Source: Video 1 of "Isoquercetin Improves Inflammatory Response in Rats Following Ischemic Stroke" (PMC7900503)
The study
The authors test the plant flavonoid isoquercetin in rats after temporary blockage of a brain artery, and in cultured rat cortical neurons after oxygen-glucose deprivation and reperfusion (OGD/R: 6 h deprivation, then 24 h reperfusion).

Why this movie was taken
It is one of five time-lapse movies of primary cortical neurons from day 17-18 Sprague-Dawley rat embryos. The culture groups are control (no OGD/R, no drug), vehicle (OGD/R only), and OGD/R with isoquercetin at 20, 40 or 80 µg/ml. The file has no descriptive caption or label; from file order it is probably the control, but this is not certain. Single panel, greyscale transmitted light with a relief-like appearance; no fluorescent marker is visible. 281 frames; the paper describes imaging over 24 h, which would be about 5 min per frame (inferred). No clock or scale bar is visible in the first and last frames.

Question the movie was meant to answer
How do the shape, position and survival of the neurons and their processes behave over the recording in this condition?

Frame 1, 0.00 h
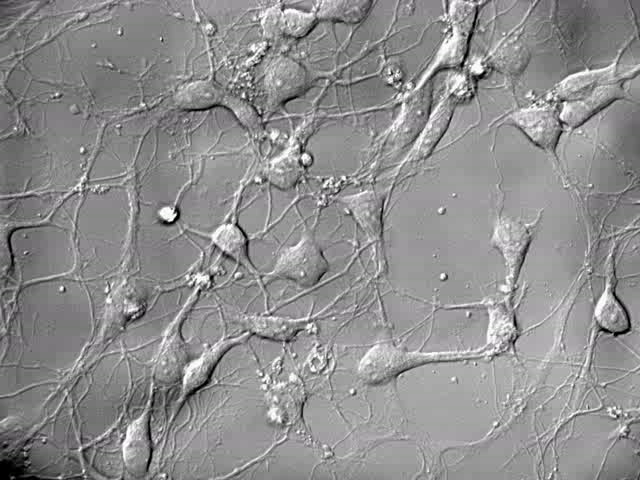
These are cortical neurons from embryonic rat brain, settled on a dish and wired into a network. Each soma makes proteins and membrane that motors carry along microtubules into dendrites and axons. Mitochondrial ATP runs the Na⁺/K⁺ pumps that hold ion gradients and cell volume. In other work, oxygen-glucose deprivation stalls those pumps, so neurons depolarise, release glutamate and take up calcium; swelling, neurite beading and death follow, and reperfusion adds oxidative stress. This film asks whether somata and processes keep their shape and place over about a day. It is probably the uninjured control, which would set the baseline turnover and motility.

At the start, the network is established and most neurons look intact. Many somata are plump, smooth-edged and pear-shaped or multipolar, tapering into thick, probably dendritic, trunks, while finer neurites cross the gaps and run together in bundles, mostly without beading. Some somata sit in small groups joined by these processes.

Some cells have already fared badly: a small, rounded, highly refractile body beside a multipolar neuron is probably a dead or dying cell, and a coarsely granular soma low in the network looks degenerating. Granular clumps lodged among the neurites are probably remnants of earlier deaths, common in primary cultures. Morphology alone cannot establish viability or treatment.

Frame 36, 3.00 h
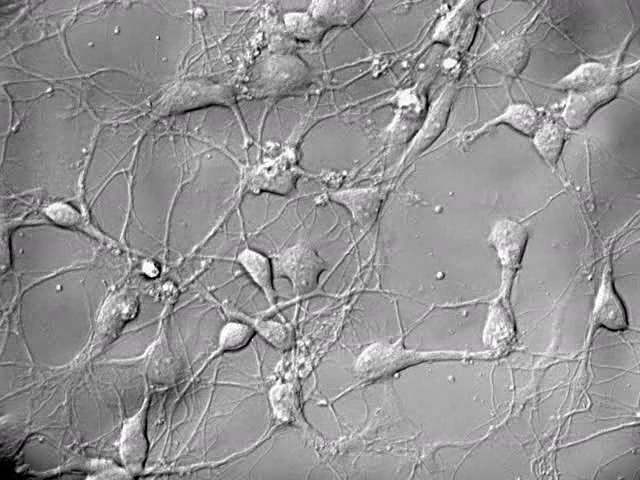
One cell divides while somata travel along existing processes, so the culture still holds proliferating cells. In the upper-right group, a broad, granular, triangular cell draws in its edges and rounds by about 2 h, pinches into two highly refractile halves within one frame interval near 2.2 h, and has become two flatter somata by 2.5 h. Rounding, cleavage and respreading in this order fit mitosis, though chromosomes are not visible; probably a neural progenitor or glial cell divided. By 3 h one daughter extends a thick process tipped by a growth cone.

Elsewhere, most neurites stay continuous and largely unbeaded. One smooth, pear-shaped soma advances about its own length, mostly in the first 1–1.5 h, to lie against a flat, multipolar soma; another closes on its neighbour below, and a spindle-shaped cell enters from the left edge along a neurite cable. This travel probably reflects actomyosin contraction and microtubule-linked pulling on the nucleus, helped by neurite tension, as in migrating neurons elsewhere.

Debris moves too. The refractile body is carried to a granular clump, and another clump slides down the upper bundle onto a soma; traction or a phagocyte could be responsible. The central soma becomes coarsely granular after about 2 h, through degeneration or accumulated debris.

The low soma I called degenerating now has a clearer outline beside granules, so debris may have obscured it.

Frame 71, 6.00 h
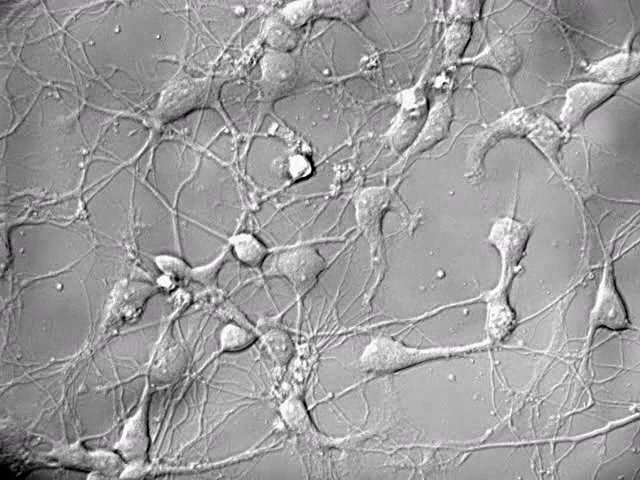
The network loses one neuron while its neighbours keep migrating and remodelling. The granular central soma holds its shape until about 3.5 h, then shrinks and rounds up within about an hour and is a compact, highly refractile body by 6 h. That favours degeneration over surface debris as the cause of its granularity. The shrinkage would fit apoptosis, but morphology cannot confirm it. Adjacent cells stay plump, so the death looks isolated.

The spindle-shaped cell travels along its cable to the older refractile body in steps. Its leading process swells just ahead of a nearly stationary soma from about 3.3 to 3.9 h; the soma then moves into the swelling by about 4.3 h, pauses, and steps again near 5 h. In other migrating neurons, such a swelling receives the centrosome before the cell body follows, and dynein is thought to pull the nucleus forward (PMC7490296), so this fits saltatory nucleokinesis. A thick leading process reaches the pear-shaped neuron, and the cable behind thins. The pear-shaped neuron rounds as its lower trunk thins or withdraws.

Outgrowth continues: the flat, triangular cell below the corpse sends down a new process tipped by a growth cone, and the daughter that led with a growth cone extends a broad, curved process, probably through actin protrusion followed by microtubule entry.

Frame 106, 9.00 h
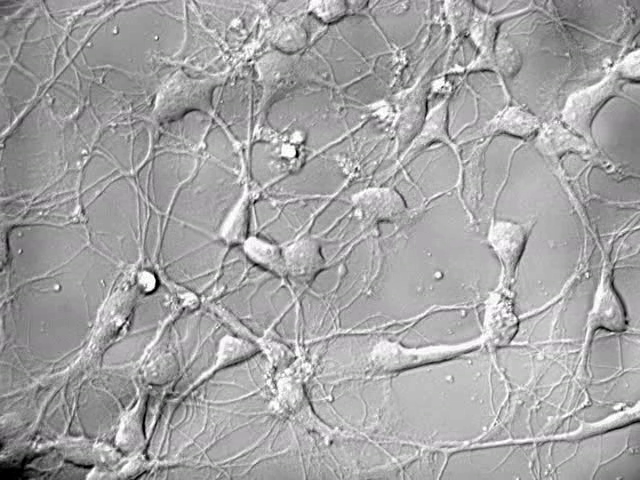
Migration continues, now with a change of track. The spindle-shaped cell leaves the refractile body by 6.5 h and follows its leading process to the pear-shaped neuron by about 7 h. It pauses beside that neuron, then turns up a converging neurite bundle by 8.5 h, tapering toward it. The pear-shaped neuron shifts against the flatter soma beside it. The traveller probably takes new adhesions on the bundle and pulls its nucleus along; the refractile body stays behind with the multipolar cell, so it was not cargo.

The dead central cell stays compact until about 7.5 h, then abruptly collapses into smaller granular fragments by 8 h, probably late membrane breakdown or disintegration. Adjacent neurites persist, giving no sign of spreading injury.

Process turnover is two-way. The flat cell below this corpse withdraws its thick descending process and spreads into a broad soma, while an upper-right neuron sends a branching process into open space, and the curved process nearby thins. Retraction with an intact soma suggests cytoskeletal remodelling rather than death.

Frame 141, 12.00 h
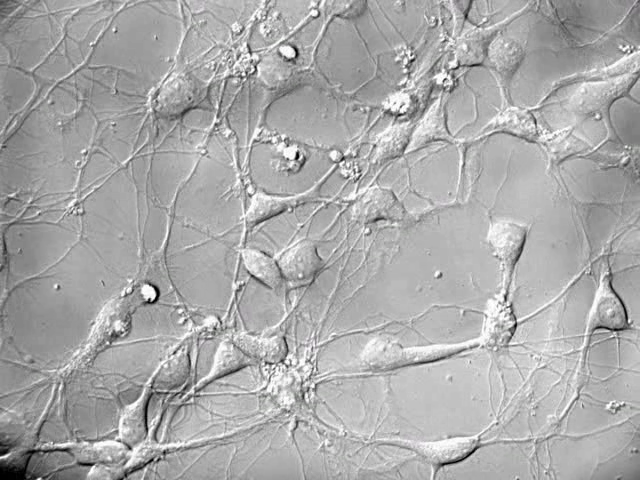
The network gains a second migrating neuron and loses another cell. A spindle-shaped soma enters from the lower right by 9.5 h and travels several soma lengths along the bottom cable in uneven steps, behind a thick leading process; this again fits saltatory nucleokinesis. The earlier traveller climbs its bundle, then by 11.5 h turns onto an oblique branch, becomes triangular and extends a process toward the flattened soma beside it. It probably reorients by stabilising microtubules in the new process.

In the upper-left group, a plump soma seems to be replaced by a rounded, highly refractile body by about 10.5 h, which is smaller by 12 h. This is probably another isolated death, since neighbouring somata persist.

The thick diagonal trunk beside the multipolar cell thins by 9.5 h and largely disappears by 10 h, while the soma at its lower end rounds, then elongates beside the triangular neuron. A trunk descending from the upper-right group also thins. With those somata intact, cytoskeletal retraction is likelier than degeneration.

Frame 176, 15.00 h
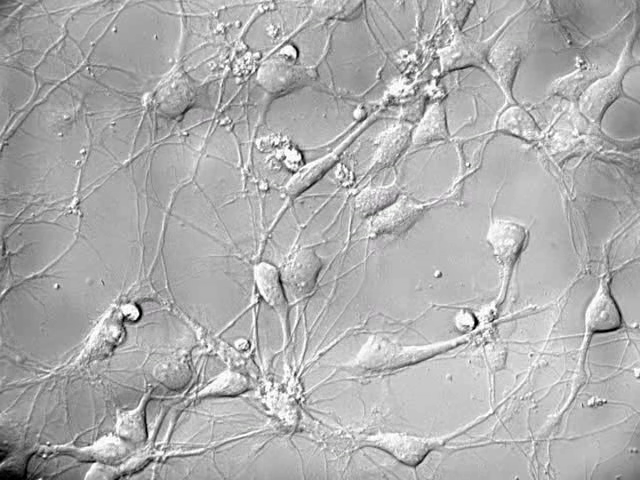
A second cell divides, confirming that the culture is not purely post-mitotic. The flattened soma ahead of the first traveller, the cell that earlier sent out and withdrew a thick process, draws in its edges by 13.5 h, is round and granular at 14–14.5 h, cleaves by about 14.7 h, and leaves two adjacent, flattening somata by 15 h. Rounding probably reflects cortical actomyosin tension and loosened adhesion. The sequence matches the division near 2.2 h, but the rounding is slower, over an hour or more. This cell is probably a neural progenitor or glial cell, although chromosomes are not visible.

The first traveller becomes a spindle and climbs toward the upper debris behind a long leading process, while the bottom-cable migrant advances about one soma length by 13.5 h and then nearly stops. The pear-shaped neuron sends a thick process downward by 14.5 h.

Right of centre, the granular soma shrinks and a refractile body emerges beside it by 14 h, suggesting another death. The older body is drawn against the shortening multipolar cell, perhaps through process retraction or phagocytic capture; engulfment is unproven.

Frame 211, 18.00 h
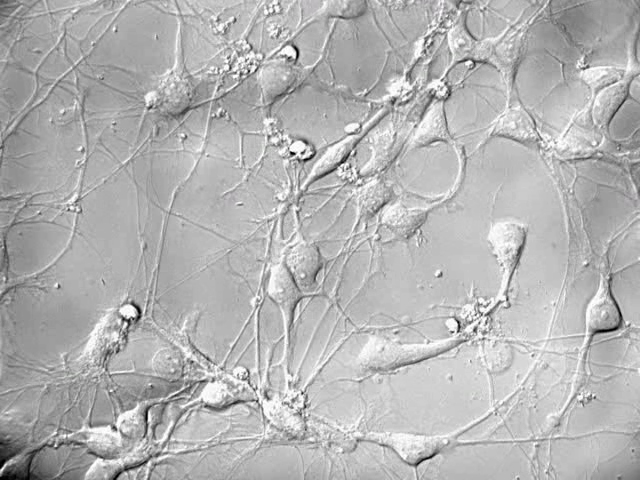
The two presumed daughters survive and reshape, which supports division. The lower one bristles with short protrusions around 16–16.5 h, then compacts, while the upper one stays plump. Post-mitotic respreading, driven by renewed adhesion and actin protrusion, would explain this, but their fate is unknown.

Migration slows. The first traveller gains only about half a soma length beneath the upper debris, and the bottom-cable migrant stays in place, although both keep their elongated leading processes. The pear-shaped neuron becomes diamond-shaped beside its neighbour, and by 17–18 h a branched process runs outward where the two meet.

Near the multipolar cell, a neurite arch gives way to a straighter cable by about 16 h, probably as tension redistributes; a feathery, actin-like protrusion later fans from this cable. Below it, a large soma that began the film pear-shaped with a tapering trunk flattens from about 15 h until its nucleus and nucleoli stand out. It could be a glial cell or a neuron losing height; shape alone cannot decide.

Right of centre, the refractile body shrinks after about 17 h beside enlarging granular debris, consistent with late fragmentation. Adjacent cells persist.

A few short, straight rods, about a fifth of a soma length, appear in open spaces from about 17–17.5 h and change place between frames, so they are unattached; early bacterial contamination is likely.

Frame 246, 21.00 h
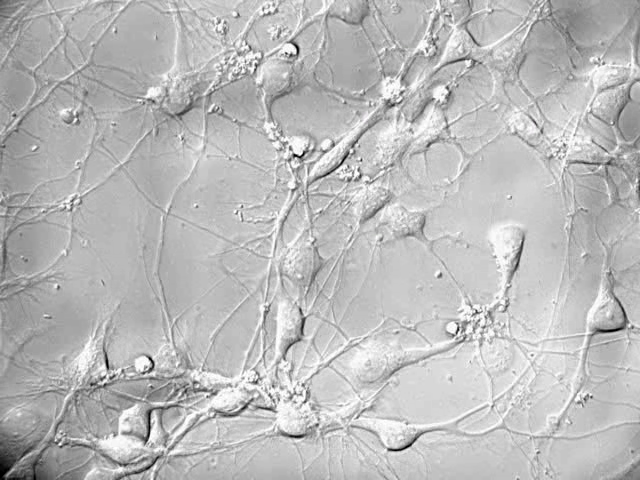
The pear-shaped neuron becomes a migrant, moving into the descending process it built earlier. Its soma elongates by 18.5 h, leaves its granular neighbour and lies about one soma length down the process by 21 h, fitting process-guided somal translocation. The first traveller stalls; the bottom-cable migrant shifts only about half a soma length.

The multipolar cell releases its refractile neighbour mostly between 18 and 19 h; by 20.5 h the body hangs on a cable, joined to the cell by a granular strand. This weakens my phagocytic-capture idea and favours adhesion and changing tension. The cell then sends protrusions upward, one arching at 20.5 h and gone by 21 h, while the flat cell beneath seems to gather onto the cable.

The lower presumed daughter extends a thin process toward the debris by about 20 h. In the upper-right group, a daughter of the first division is left compact and granular by 20 h as the thick trunk joining it to the cell above is withdrawn, through retraction or early degeneration.

The rods become more numerous and keep shifting between frames. Their uniform, straight form and increase make motile or drifting bacteria likelier than cell debris, so the culture may no longer be sterile.

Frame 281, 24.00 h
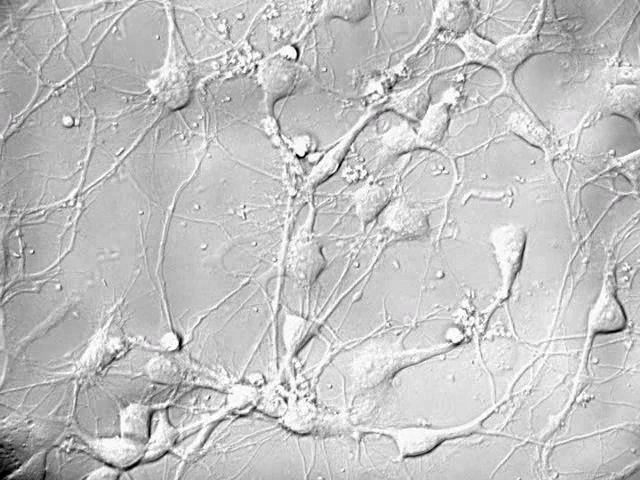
The network stays alive and plastic to the end, but migration no longer progresses. The bottom-cable migrant reverses: from its most advanced position near 21.5 h, its soma backs up by roughly half to two-thirds of a soma length by 24 h, while its front process thins and its rear process thickens. Tension or adhesion probably shifted from front to rear. The first traveller stays put. The pear-shaped neuron barely advances and becomes triangular by 22.5–23 h, probably as adhesion and cortical tension redistribute.

The flat cell's apparent gathering onto the cable was temporary: by 21.5–22 h it has spread beneath, its nucleus distinct again. Above it, the multipolar cell compacts by 23 h but keeps fine spikes. The refractile body reaches the foot of the descending neurite by 24 h, still tethered by its granular strand.

In the upper-right group, a thick branched trunk again joins the upper cell to the granular daughter, which persists, so death is not evident there. The later pair of daughters persists too, but the lower one's thin process becomes hard to trace.

The rods multiply in open spaces, some lying end to end in chains nearly a soma length long by 23–24 h, which strongly suggests bacterial contamination. Deaths stay scattered and most of the network persists, compatible with an uninjured control but not proof of one; the last hours may also reflect a contaminated medium.

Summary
These embryonic cortical neurons form a living network that keeps rebuilding itself. ATP-driven pumps hold soma volume, while actin, microtubules and motors extend, withdraw and pull on neurites. These mechanisms are known from other work; the film shows only their outcomes.

From 0 to 6 h, somata travelled along existing neurites. One spindle-shaped cell moved in steps, entering a swelling of its own leading process near 4 h, which fits saltatory nucleokinesis (PMC7490296). It changed tracks by 12 h and stalled after 18 h. A second migrant entered along the bottom cable by 9.5 h, nearly stopped after 13.5 h, crept on until about 21.5 h, then backed up. The pear-shaped neuron moved down its own process between 18 and 21 h.

Deaths were scattered: a central cell shrank from about 3.5 h and fragmented by 8 h, an upper-left cell was probably lost by 10.5 h, and another right of centre by about 14 h. Two cells rounded and apparently divided, near 2.2 h and 14.7 h. Trunks and fine processes came and went throughout, yet the network persisted to 24 h. Loose rods, probably bacteria, appeared from about 17 h and multiplied.

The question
The movie answers this partly. Within this field, shape and position are clear: most somata persist, several migrate, and neurites extend and retract without widespread beading or collapse (compare 0, 6, 12, 18 and 24 h). The teardrop neuron at the right edge and the upright neuron right of centre barely move, so motility is selective.

Survival is less certain. At least three cells appear to die (6, 12 and 18 h frames), while their neighbours persist, but no viability marker confirms this, and cells crossing the field edge prevent a reliable survival count. The pattern fits an uninjured control. The four companion movies support that: cells and neurites texture about 60% of this field throughout, against about 30% at the start of each of the others, which also show many loose corpses. But none is captioned, each shows one field, and cell density alone could differ, so neither the condition nor any effect of isoquercetin is established. Probable contamination makes the last hours a poor baseline.

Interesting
First, neurons use neurites as tracks, switch between them, stall and even reverse. The slowing began before the rods appeared, so contamination cannot explain all of it; maturation, crowding or declining culture health could contribute. I am confident of the movement, but not of its cause. Doublecortin and nuclear labels, with myosin II or dynein inhibition, would test the mechanism; repeating the film in a culture confirmed sterile would test culture health.

Second, two cells apparently divided, and a large, once pear-shaped soma flattened from about 15 h. Progenitors or glia are therefore probably present and could influence survival after OGD/R. I am confident of both divisions and unsure of identity. A live histone label, then Ki67, GFAP and Tuj1 staining, would test both.

Third, refractile corpses persist for hours, and one moved from the multipolar cell onto a cable while still tethered. Clearance may be slow because microglia are scarce; this is a guess. Annexin V with a pH-sensitive corpse dye and Iba1 staining, or added microglia, would distinguish adhesion from engulfment.

